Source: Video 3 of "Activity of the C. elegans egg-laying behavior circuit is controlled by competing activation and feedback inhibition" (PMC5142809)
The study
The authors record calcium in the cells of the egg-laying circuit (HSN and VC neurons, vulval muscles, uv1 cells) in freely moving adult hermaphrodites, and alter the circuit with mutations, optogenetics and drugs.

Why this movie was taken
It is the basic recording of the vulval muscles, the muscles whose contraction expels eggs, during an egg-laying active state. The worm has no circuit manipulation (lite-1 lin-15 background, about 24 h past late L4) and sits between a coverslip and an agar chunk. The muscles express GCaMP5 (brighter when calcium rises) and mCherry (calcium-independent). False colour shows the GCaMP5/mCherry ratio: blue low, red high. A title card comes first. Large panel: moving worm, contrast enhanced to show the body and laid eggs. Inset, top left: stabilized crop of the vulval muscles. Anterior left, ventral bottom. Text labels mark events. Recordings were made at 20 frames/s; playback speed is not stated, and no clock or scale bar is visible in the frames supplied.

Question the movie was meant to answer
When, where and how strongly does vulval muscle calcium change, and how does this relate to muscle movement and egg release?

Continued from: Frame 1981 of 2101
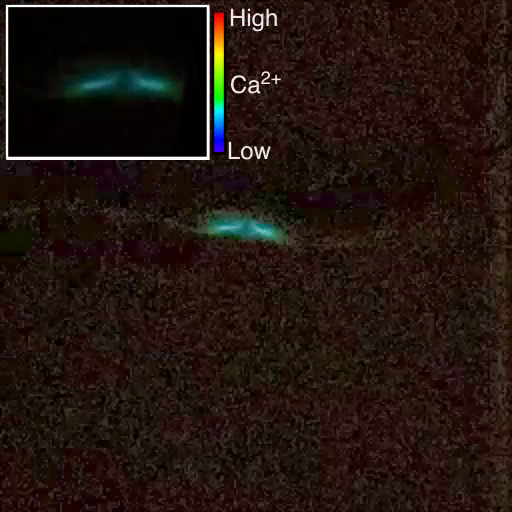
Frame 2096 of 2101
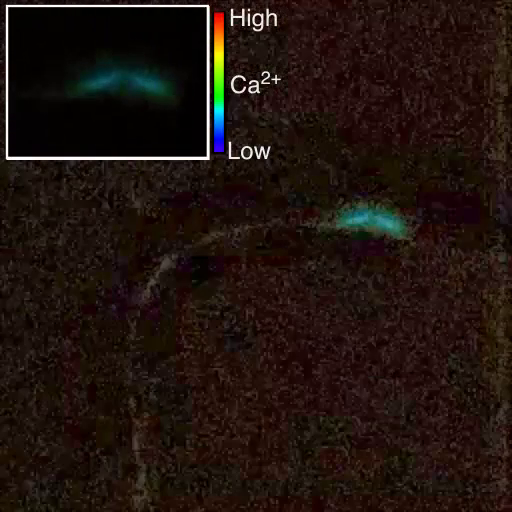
The vulval muscles fire one last weak, local calcium transient, then return to rest without opening the vulva. The posterior group's far end rises to about mid-scale and fades soon after, while the anterior group barely changes and the slit stays narrow. The quiet of my last note has thus been broken: some posterior cells remain excitable, but their activity fails to spread. The rise comes while the body at the vulva is nearly straight, so like the last two laying contractions it does not need a local ventral bend to start. Perhaps input from HSN or VC, or stretch, is now too weak to recruit the other cells, although uv1 inhibition is equally untested.

A broad ventral bend then forms ahead of and across the vulva, yet both groups stay low, again showing that bending alone is not enough. The picture is fading out at the end, so the final dimness is not a calcium fall.

Across the recording, partial transients released no marked egg, whereas the three full recruitments of both groups accompanied five. Calcium in the muscles seems to produce release when it spans the slit. Whether the active state has ended remains unknown.

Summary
The vulval muscles form anterior and posterior groups that pull the vulva open when calcium triggers contraction. From other work, HSN and VC neurons excite them and uv1 cells inhibit the circuit; vm1 and vm2 are coupled, but the two groups are reported not to be physically connected and to share HSN input (PMC6363226). Times are movie frames, because playback speed is unknown.

The muscles first fired three partial transients (about frames 301–831), led by the anterior ventral cells, with the posterior ventral edge joining late in the second and third. They coincided with ventral bends and released no egg. Both groups then reached full activation three times. The first (about 969–1031), anterior-led, released one egg; the second (about 1165–1236) and third (about 1500–1636), both posterior-led, released two each. Each time the groups separated, the slit closed, and only then did the ratio visibly fall. The eggs show as dark bodies on the agar as the slit closes. Between contractions calcium settled in falling steps, near 45%, then 34%, then under 30% of the scale. A last weak posterior transient (about 1985–2030) failed to spread. Later ventral bends often brought no response, and the worm also backed up over its eggs, so bending probably only permits activity, with excitability deciding its strength.

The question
The movie answers partly. It shows clearly where calcium rises: release accompanies high calcium in both groups across the slit (991–1031, 1211–1236, 1556–1636), whereas local or unequal rises (301, 566, 797, 2005) released no egg. Strong calcium precedes most of the slit's widening, and the separating groups (1226) argue for contraction over passive bending. Shortening alone does not, since the groups also shorten in bends while calcium falls (1031–1066). Eggs appear within a few frames of the widest gap (1013, 1229–1233, 1605–1609).

It does not give peak amplitudes, because the scale saturates, nor durations in seconds. Older eggs crowd the third release, so individual exits there are uncertain. One worm and three contractions show association, not that full recruitment is required, and cannot identify what drives it. Elsewhere, all 29 releases scored came with joint vm1 and vm2 activity (PMC6363226).

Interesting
1. The dorsal edges fill last in all three contractions (991, 1211, 1556) and fall early. vm1 may fire before vm2, or dorsal parts may be thinner or more weakly activated. Order: fairly sure; cell identity: a guess, though vm1-only transients are known (PMC6363226). Test: fast volumetric imaging with vm1- or vm2-specific reporters, or with the vm2 arms removed.

2. The third contraction opened the slit twice during one sustained calcium signal (1577 and 1601), but new eggs appeared only with the second, wider opening. The first pull may have been too weak, or no egg was in place. Two openings: fairly sure; no egg at the first: moderately sure. Test: a faster, lower-affinity sensor with simultaneous brightfield imaging of the uterus.

3. Resting calcium steps down after successive contractions (1085–1140, 1360–1455, 1800–1980). HSN modulation or uterine stretch could sustain a primed state that fades as eggs leave. Sure of the levels on this display, unsure of cause. Test: compare interval calcium with HSN silenced or in sterile worms, across many active states.

